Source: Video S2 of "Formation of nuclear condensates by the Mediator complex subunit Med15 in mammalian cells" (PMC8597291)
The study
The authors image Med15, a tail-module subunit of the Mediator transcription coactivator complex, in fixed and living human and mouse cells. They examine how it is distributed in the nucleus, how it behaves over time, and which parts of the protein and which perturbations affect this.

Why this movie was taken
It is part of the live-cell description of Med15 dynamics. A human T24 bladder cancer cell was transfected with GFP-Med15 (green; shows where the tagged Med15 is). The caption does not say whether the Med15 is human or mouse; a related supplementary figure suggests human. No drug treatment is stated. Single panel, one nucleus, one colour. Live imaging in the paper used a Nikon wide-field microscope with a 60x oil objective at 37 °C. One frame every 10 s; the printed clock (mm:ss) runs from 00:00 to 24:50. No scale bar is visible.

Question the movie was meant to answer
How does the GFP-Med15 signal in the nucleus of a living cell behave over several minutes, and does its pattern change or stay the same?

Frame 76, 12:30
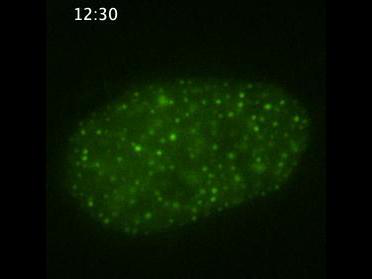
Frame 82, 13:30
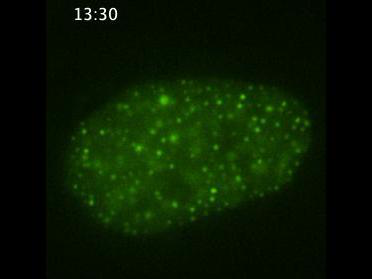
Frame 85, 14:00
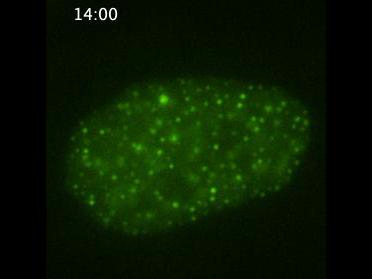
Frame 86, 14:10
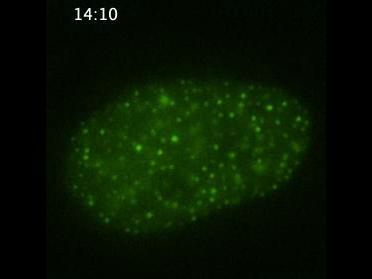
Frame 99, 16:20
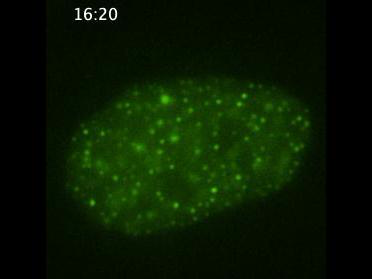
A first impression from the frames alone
Two GFP-Med15 foci appear to fuse and round up within about a minute. The frame-by-frame notes follow two bodies at 15:10, one elongated body at 15:30-15:40, and one nearly round, brighter focus from 15:50 carrying roughly their combined signal. The contact sheets show a single bright focus there at 16:10 and through 24:50, including after the 21:10 refocus. Conserved signal argues against the partner dissolving or leaving focus. Merging with relaxation is expected of a body whose molecules can rearrange, so the foci may be liquid-like; that is inference. If the rounding is real, taking tens of seconds for so small a body would suggest a viscous or chromatin-restrained material, but the blur limit may hide the true shape. One focus settling above the other in depth remains possible.

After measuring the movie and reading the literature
Two Med15 spots merge, as the paper shows
In one nucleus, two neighbouring spots of the gene-control protein Med15 come together into one brighter spot that stays single for nine minutes, and this is the same event the authors already picture as fusion.

What cannot be shown comes first. Whether the two foci touched and mixed is untested: the movie is one wide-field plane, with no z-stack and no half-bleach. And across movies, merge-like events are no commoner than split-like ones: 43 against 41 in this movie and 16 against 16 in Video S3, with a detector that does catch this event. The finding is therefore 1 pair in 1 nucleus, with no verified repeat in 3 other movies.

For that pair, the pixels bear the first reader out. Two spots at the lower-left rim are resolved by frame 19 and about 7 px (roughly 0.57 µm) apart in frames 60-67, then 5.6 px by 76-85. The separation falls from 5.4 to 3.4 px in frames 92-95, and from 96 one spot describes the image nearly as well as two. Image-wide steps fall at 85/86 and 127/128, outside the event. The single spot persists to frame 150, blurring at 118-126 and sharpening again without splitting.

Signal was compared with 38 control foci. The merged spot has 1.16 times the pair's earlier total, inside the control range (quartiles 0.93-1.23). If one spot had simply faded, the survivor would have risen 1.8-fold by integral, which 0 or 1 of 38 controls did; by peak height from frames 78-85, 3 of 38 did. The merged spot sits at the pair's brightness-weighted midpoint (201.8 against 201.5 px), about 1.8 control sd from the lower spot. These favour joining over fading, but overlap in projection would give the same values. I put joining at about 65% and overlap or tethering at about 25%.

Aspect ratio falls from about 1.4 to 1.05, but isolated foci are 4.1 by 4.8 px and the merged spot 5 px. The rounding is at the blur limit, so no relaxation time or viscosity follows. Liquid-like behaviour is the authors' inference, helped by FRAP recovery in about 10 s, and they caution that such tests are not definitive.

The event is in the source paper. Fig. 3c boxes this focus in this nucleus as 'fusion', the Video S2 caption says the same, and Fig. S7a gives another case. Figs 2, S5 and S6 show no fusion. The nearest other opened work is a simulation of nucleoli whose merging is slowed by chromatin. What is left is measurement: 'within about a minute' covers only the last part of a slower approach. Verdict: observation confirmed, merging likely, viscosity unsupported, not new.

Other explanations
1. Two foci overlapping in projection, or held together on the same chromatin, without mixing: about 25%. For: axial blur, equal merge and split counts; it also predicts the midpoint position and summed signal. Against: no re-separation in 54 frames through a refocus.
2. One spot fades or leaves focus while the other brightens: about 8%. For: many foci brighten after the frame-86 step; 3 of 38 controls rise as much by peak height. Against: integral rise matched by 0-1 of 38, and the merged spot lies 1.4 px from the lower spot's position (control sd 0.78, so about 1.8 sd).
3. Splice, compression or focus-step artefact: about 2%. Against: no step in 92-99.

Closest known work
PMC8597291 (passages, Figs 2, 3, S5, S6, S7 opened): the same event, same nucleus, same label 'fusion'. Left as new: only the measurements.
PMC8613291 (passages opened): simulated nucleoli in a chromatin network, slowed coalescence and sub-diffusive approach; same idea, different body, modelled.
PMC9841400 (passages opened): androgen receptor foci with liquid-like features by FRAP; no fusion result in the passages returned.
PMC7946874 (abstract only): Hes puncta in Ciona, viscous droplets with limited fusion because of DNA association.
PMC8514506 (abstract only): droplet fusion in vitro governed by shear relaxation.

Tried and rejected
First detector missed the target, so its counts are not used. The relaxed detector catches it but shows no forward excess. Three other candidate merges in the main movie, near (303,128), (127,104) and (188,113), look less clean and were not confirmed. Two-Gaussian fits in frames 2-16 lock onto another neighbour (about 12 px) and were dropped. Viscosity from rounding time: rejected. The first script failed on a missing module.

